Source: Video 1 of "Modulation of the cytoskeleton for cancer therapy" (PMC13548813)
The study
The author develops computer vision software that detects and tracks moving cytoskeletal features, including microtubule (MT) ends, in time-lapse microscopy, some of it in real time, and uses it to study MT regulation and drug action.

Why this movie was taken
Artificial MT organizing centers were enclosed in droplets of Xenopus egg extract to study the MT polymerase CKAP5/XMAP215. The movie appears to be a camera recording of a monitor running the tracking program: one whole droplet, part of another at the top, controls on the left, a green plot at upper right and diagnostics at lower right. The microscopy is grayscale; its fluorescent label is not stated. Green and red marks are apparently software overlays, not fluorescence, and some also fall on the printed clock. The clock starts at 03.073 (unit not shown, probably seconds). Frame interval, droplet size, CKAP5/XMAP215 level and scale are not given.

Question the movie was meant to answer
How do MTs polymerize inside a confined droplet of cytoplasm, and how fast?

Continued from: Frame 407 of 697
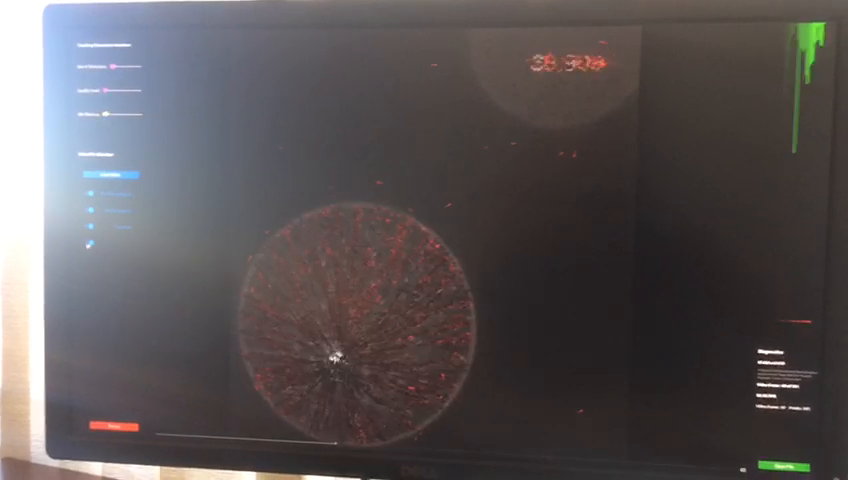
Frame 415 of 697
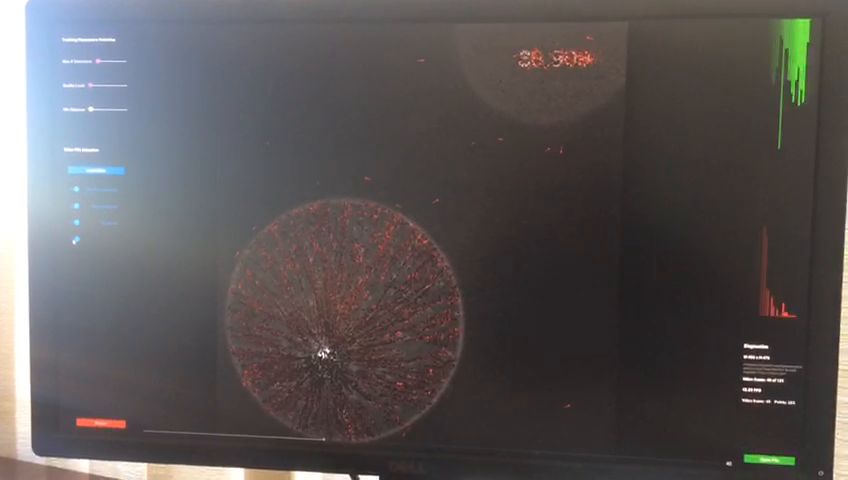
The aster shows no new growth or rearrangement, because the program is still working on the same microscope image: the clock stays near 38.9 and the image counter at 40. Tips could have advanced in the extract between exposures, but this image cannot show it.

The steadier view makes the accumulated paths easier to follow. They converge around the off-middle organizing center and run nearly straight to the rim, as expected if plus ends followed radial microtubules, though these streaks are the stored marks themselves and not separately labeled polymer. Around the center the marks are dense and dark. The small bright spots there are probably gaps through which the bright center or nearby microtubules show, so they give no reason to see young tips or loose nucleating material.

The lower plot is flat, then rises keeping roughly the same outline: a tall peak, a shorter tail and a small outlying bar. The tips have not changed speed; one result is probably being drawn gradually. The taller peak I earlier attributed to more linked features could therefore have been partly this drawing effect.

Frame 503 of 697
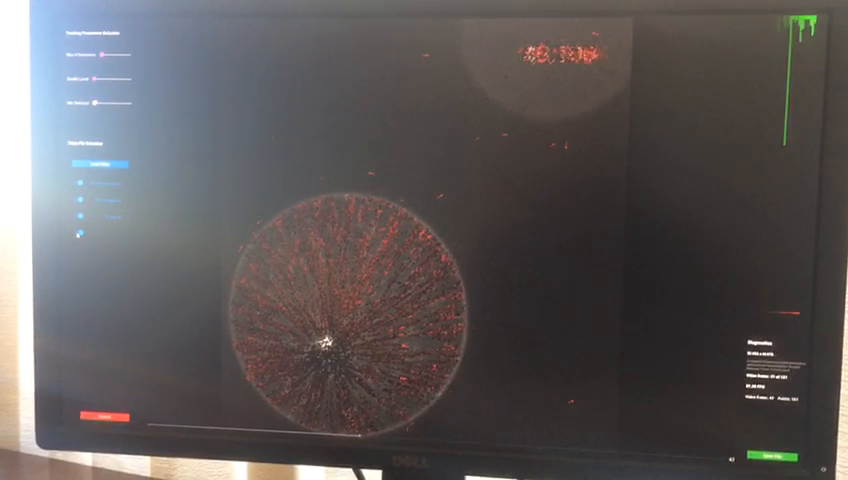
The organizing center has shifted slightly toward the droplet middle while the aster stays dynamic through about seven newly sampled moments: the image counter appears to go from 40 to 47 and the clock from about 38.9 to 46. Relative to the rim, the center has moved about 0.05 of the droplet radius in this interval and 0.08–0.1 since the start. Its bright body now extends past its original outline, which marks drawn over it could not produce, and lies to one side of the place where the older trails converge.

This is far slower than the tips, which advanced roughly 1–3% of the radius per image early on. Slow net force on the aster could cause it, such as dynein pulling, microtubules pushing on the nearer boundary, or cytoplasmic flow; the movie cannot separate them. In frog eggs, drag on cargo hauled by dynein has been modeled as a way to center centrosomes [PMC3698173].

Brighter marks become more extensive along the existing rays, so tips probably still follow much the same paths, but the history is not fresh because earlier marks remain. The program's blurry point count falls from above 200 to roughly 150–160. Tips may be lost by catastrophe, reaching the rim or leaving focus, or the tracker may detect fewer, so this is no evidence of net depolymerization.

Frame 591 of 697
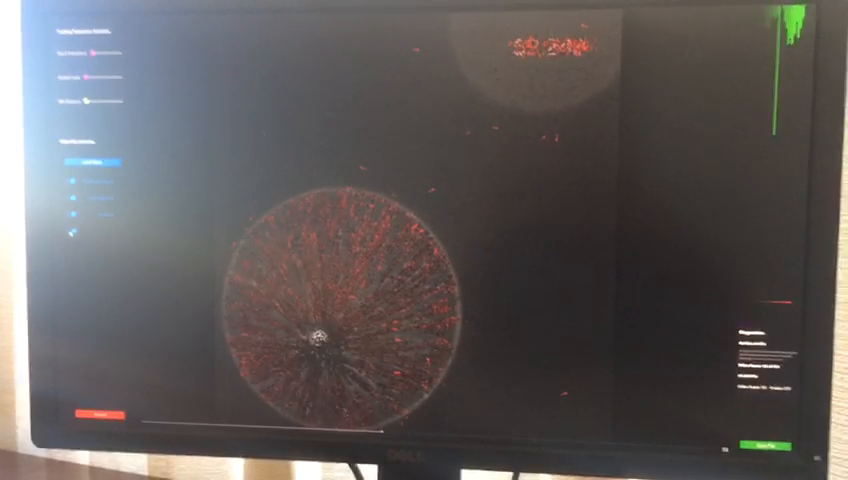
The aster stays dynamic through about six more sampled moments, with the organizing center still slightly nearer the droplet middle: the image counter appears to go from 47 to 53 and the clock from about 46 to 52. If the unit is seconds, typical extract growth would carry each plus end about 1–3 µm. Marks still follow the same rays, with little further spread. The center gains only about 0.02 of the droplet radius toward the middle, bringing the total to about 0.1, so any net force on the aster now produces little movement.

The center looks speckled and ring-like in sharp views as well as blurred ones. New marks drawn over its bright disc probably create this look, so it is no evidence that the nucleating material has opened or dispersed.

The blurry point count first falls, then fluctuates, roughly between 120 and 180, with no steady decline. A count that can rise again does not follow one fixed set of tips. It more likely reports how many features are detected in each image, and so measures neither tip lifetime nor microtubule number. Polymerization speed and CKAP5's share remain unresolved.

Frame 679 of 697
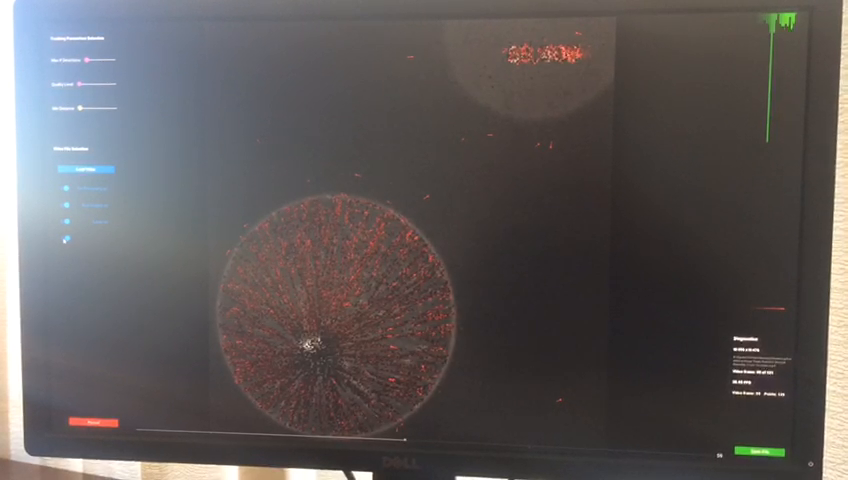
The aster stays dynamic through about six more sampled moments: the image counter appears to go from 53 to 59 and the clock from about 52 to 58. If the unit is seconds, typical extract growth would carry each plus end about 1–3 µm. Stored positions form slightly denser dotted chains along the existing rays, extending to the rim, so tips probably still follow much the same straight paths.

The organizing center remains off-middle but no longer at its original site: it stays about 0.1 of the droplet radius closer to the middle along its starting axis. Its brightest part also moves sideways, by roughly 0.05. Marks now cover one flank, so that sideways move may be masking and not motion. The surrounding bright specks are probably gaps between marks as well.

The point count, though blurry, appears to climb above 200, drop to about 120 and partly recover within these few images, while the paths stay in place. Such swings are too abrupt to follow microtubule number and probably reflect changing detection, so the count cannot give a catastrophe rate. True speed and CKAP5's contribution remain unresolved.

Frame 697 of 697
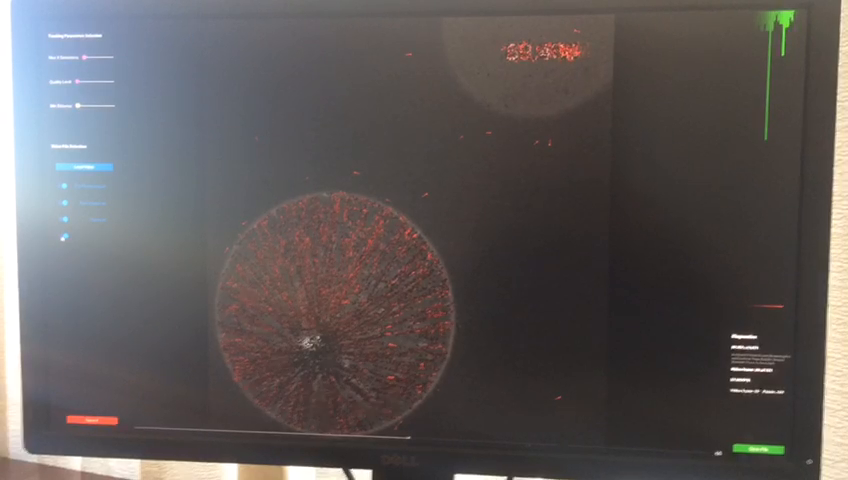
The aster reaches the end of the movie still organized along radial paths, but with at most one newly sampled moment here: the clock appears to step from about 58.4 to 59.4. If those are seconds, typical extract growth would add only 0.2–0.5 µm per plus end, hidden among marks stored along the same straight rays.

The blurry point count seems to rise from the 120s to about 147 while the image counter still reads 59. Microtubules were not nucleating in that time, because no new microscope image had arrived; the program probably updated its detections.

Over roughly 56 clock units, radial paths persisted to the droplet rim while the organizing center crept about 0.1 of the droplet radius toward the middle, without reaching it. Early marks advanced outward image by image. Together these support sustained outward movement, probably plus-end polymerization, around a center that net forces or flow move only slowly. Calibrated speed and CKAP5's contribution remain unresolved.

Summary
The droplet of egg extract confines an aster: an artificial organizing center nucleates microtubules, whose plus ends generally grow outward by adding tubulin, a step CKAP5/XMAP215 speeds in other work. The aster was already formed at clock 3.07, with faint radial dashes and short tracked streaks reaching the droplet edge. By about 6 units, streaks had lengthened outward on all sides, near the center and far out; by about 15, they had joined into rays. From then to 37.9, new positions fell mostly on the same rays.

At 38.9 the program redrew the stored marks in other tones, probably on a command. The dark radial streaks seen afterward are those older trails, not independent evidence of fibers. The organizing center began about 0.35 of the droplet radius off-middle and crept roughly 0.1 radius toward the middle, most clearly between about 39 and 46 units. No aster-wide collapse or rotation was visible.

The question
The movie answers partly how, and does not answer how fast. Tracked features, probably growing plus ends, move outward along straight radial paths throughout the confined cytoplasm, without an obvious single front or aster-wide arrest. Between images in frames 1–123, new marks land mainly ahead of older ones, and in the earliest images unmarked dashes shift outward too. The step is roughly 1–3% of the droplet radius per image. Outward sliding or transport is not excluded, and what tips do at the boundary is hidden. Images arrive about 1.02 clock units apart, but unit and scale are missing. Interphase extract elsewhere gave 30 µm per minute [PMC5207775]; if the clock reads seconds, a 2% step at that rate would imply a radius near 25 µm, which is only a guess. Without a CKAP5 comparison, its contribution is untested.

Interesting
First, the center moves slowly and only partly toward the middle, far more slowly than the tips. Dynein pulling, boundary pushing or flow could move it; drag may explain the slowness. I am confident of a shift toward the middle, less so of its timing because marks cover the center, and not of the cause. Dynein inhibition, longer imaging and varied droplet size would test this.

Second, wedges between rays gather few marks, most clearly on the long side of the center (frames 189 and 263). Uneven nucleation or bundling could leave these gaps, but missed, out-of-focus tips could too; confidence is moderate. Three-dimensional imaging of labeled tubulin plus EB1 would tell them apart.

Third, streaks begin far from the center as well as near it, even in frame 1. Microtubules might branch from older ones; a model fitted to extract asters needs nucleation away from the center [PMC5207775]. Long-lived ones might simply still be growing; confidence is low. Following EB1 comets while depleting augmin would show whether distant starts disappear.

